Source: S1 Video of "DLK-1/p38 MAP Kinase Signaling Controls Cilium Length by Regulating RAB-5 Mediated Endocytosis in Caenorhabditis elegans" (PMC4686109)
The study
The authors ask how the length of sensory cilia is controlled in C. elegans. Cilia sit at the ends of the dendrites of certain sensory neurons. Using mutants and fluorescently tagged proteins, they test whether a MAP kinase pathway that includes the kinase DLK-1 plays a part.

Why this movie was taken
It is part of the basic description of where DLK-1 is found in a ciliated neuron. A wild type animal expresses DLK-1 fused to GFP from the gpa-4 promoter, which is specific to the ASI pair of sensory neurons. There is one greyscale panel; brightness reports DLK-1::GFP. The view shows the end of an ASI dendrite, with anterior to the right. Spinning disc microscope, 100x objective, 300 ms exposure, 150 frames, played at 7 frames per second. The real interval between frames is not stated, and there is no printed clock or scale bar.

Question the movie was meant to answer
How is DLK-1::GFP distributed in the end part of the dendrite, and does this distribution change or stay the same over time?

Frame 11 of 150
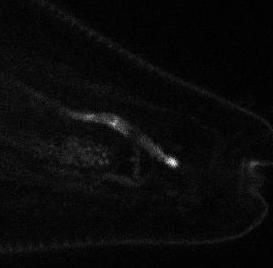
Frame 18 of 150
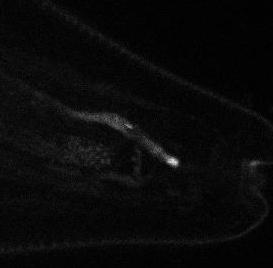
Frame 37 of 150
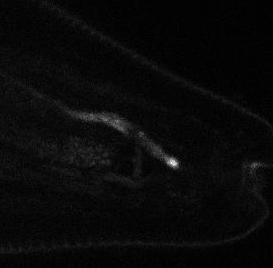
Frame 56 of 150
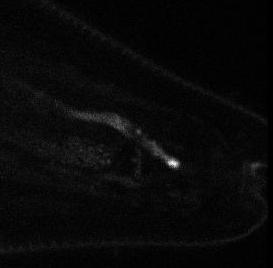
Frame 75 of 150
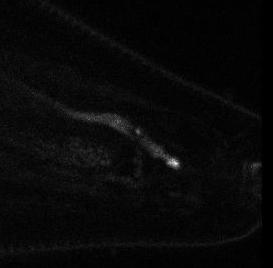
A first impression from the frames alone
Discrete DLK-1::GFP particles move only toward the cilium. Seen: compact particles run distally (frames 5-21, 33-52, 85-106, 113-134), several can be followed to the edge of the terminal pool, and none is seen returning. One-way persistence and compactness argue against free diffusion. Known: dendritic microtubules in ciliated neurons of this worm have minus ends toward the cilium, and dynein-1 carries vesicles there. Inference: some DLK-1, a kinase usually thought of as cytosolic or axonal, rides on vesicles or another motor-bound carrier to the presumed ciliary base. The background predicts a distribution, not visible carriers. Returning DLK-1 could be diffuse or too dim to see.

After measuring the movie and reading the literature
DLK-1 dendrite specks travel one way, toward cilium
In one nerve cell of one worm, all seven clear tracks of bright DLK-1 specks run along the dendrite toward the base of the cilium and none runs back, although dim or slow return could not be excluded and at least one speck stops on the way.

The ASI neuron sends a long dendrite to the nose, where its cilium begins. DLK-1::GFP fills the last part of this dendrite and gathers in a bright pool, which Fig 4A of the paper places at the cilium base. The first reader saw compact particles travelling only toward that pool.

The cause cannot be tested here: there is no motor mutant, dendrite co-label, GFP-only control or second animal. The movement can. A kymograph shows sharp lines, all sloping distally, in bursts near frames 1-21, 33-55, 84-106 and 120-133. A tracker blind to direction found 7 of 7 clear tracks distal, against 0.4 expected from shuffled frames, and reversed its answer when the movie was reversed. A looser threshold gave 10 distal and 1 proximal; the loosest gave 13 and 8, which is noise.

'Only toward the cilium' holds for bright particles. Artificial returning spots were always found at contrast 16 or more, but 14 of 18 times at contrast 12, where the dimmest real particles lie, and rarely at 6. Slow return was searched without a positive control.

At least one particle does not reach the pool. It stops near frame 20 at the dim waist, where a spot remains to the end. Others pass it. The pool brightens during the later arrivals, but it had dimmed before, and it ends as bright as it began, so net delivery is only suggested.

Steady travel past parked spots rules out diffusion and tissue motion. A motor is the likeliest cause. Dendritic microtubules here are thought to point their minus ends to the cilium (established knowledge), which favours dynein-1. Vesicle, protein cluster and overexpression aggregate are not separated; in the soma the puncta overlap little with RAB-5 or a Golgi marker.

The paper already says that some puncta are mobile in dendrite and soma, and published the movie for that. I found no direction, speed or kymograph for DLK-1, and the model in Fig 10 has no DLK-1 carrier. One-way dendritic transport, with stops near the ciliary base, is known for IFT particles, and directed dendritic transport for OCR-2. Endogenous GFP::DLK-1 is barely visible in wild type, and the key 2023 paper could not be read.

Verdict: a real direction bias, 7 of 7 tracks in one dendrite, in a movie already described as motile: a new cargo for a known route.

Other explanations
1. Overexpressed DLK-1::GFP aggregates, or GFP in a degradative organelle, on the same motors: about 20%. For: transgene, stopped spots, and endogenous GFP::DLK-1 barely visible in wild type. Against: little direct; GFP::DLK-1 puncta in interneurons are also transgenic.
2. Autofluorescent granules in ASI: about 3%. Fig 4A marks DLK-1 foci, but there is no unlabelled control.
3. Noise, drift or free diffusion: under 2%. Against: 7 tracks against 0.4 expected, none reversed; drift about 1 px.
4. Dim, slow or rare return traffic as well: about 30%, compatible with the main reading. Injection is weak below contrast 12. If directions were equal and tracks independent, 7 of 7 has one-sided p = 0.008; bursts make it less strict.
5. Tissue motion or bulk flow: under 2%. Parked spots stay while others pass.

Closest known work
Nearest opened: PMC11970479 (passages): IFT-A and IFT-B, most likely on vesicles, go from soma to cilium in C. elegans phasmid dendrites and stop at distinct places near the base. Same motion and stopping; different cargo and neuron, thousands of tracks. What is left as new is the cargo, DLK-1, and its direction in an ASI dendrite, in one movie.
PMC4686109 (opened, source): same movie, mobile punctae, no direction.
PMC9300729 (opened, passages): OCR-2, a channel, directed toward the ciliary base in the dendrite.
PMC11917482 (opened, passages): endogenous GFP::DLK-1 barely visible in wild type, higher in IFT mutants; no motility found with the search words.
PMC2627918 (opened, passages): GFP::DLK-1 puncta in interneurons; no motility in the passages.
PMC11524585 (not opened, abstract start): fly DLK at axon terminals, needing palmitoylation.
PMC10523469 (Sun and Jin 2023): tried, not in the open collection; the most relevant unread paper.

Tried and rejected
Direction from hand-marked tracks: biased, replaced by the blind tracker. My first null (maximum 1.99) was too small; with more permutations it reaches 2.83, so 4 of the 12 distal peaks above 1.8 are not individually secure. At low tracker thresholds the bias vanishes into noise. Slow return: nothing found, no positive control. Calibrated speed: given up, because the interval is unknown and the Fig 4A scale bar belongs to another image. Ten literature searches gave no DLK-1 dendritic direction.

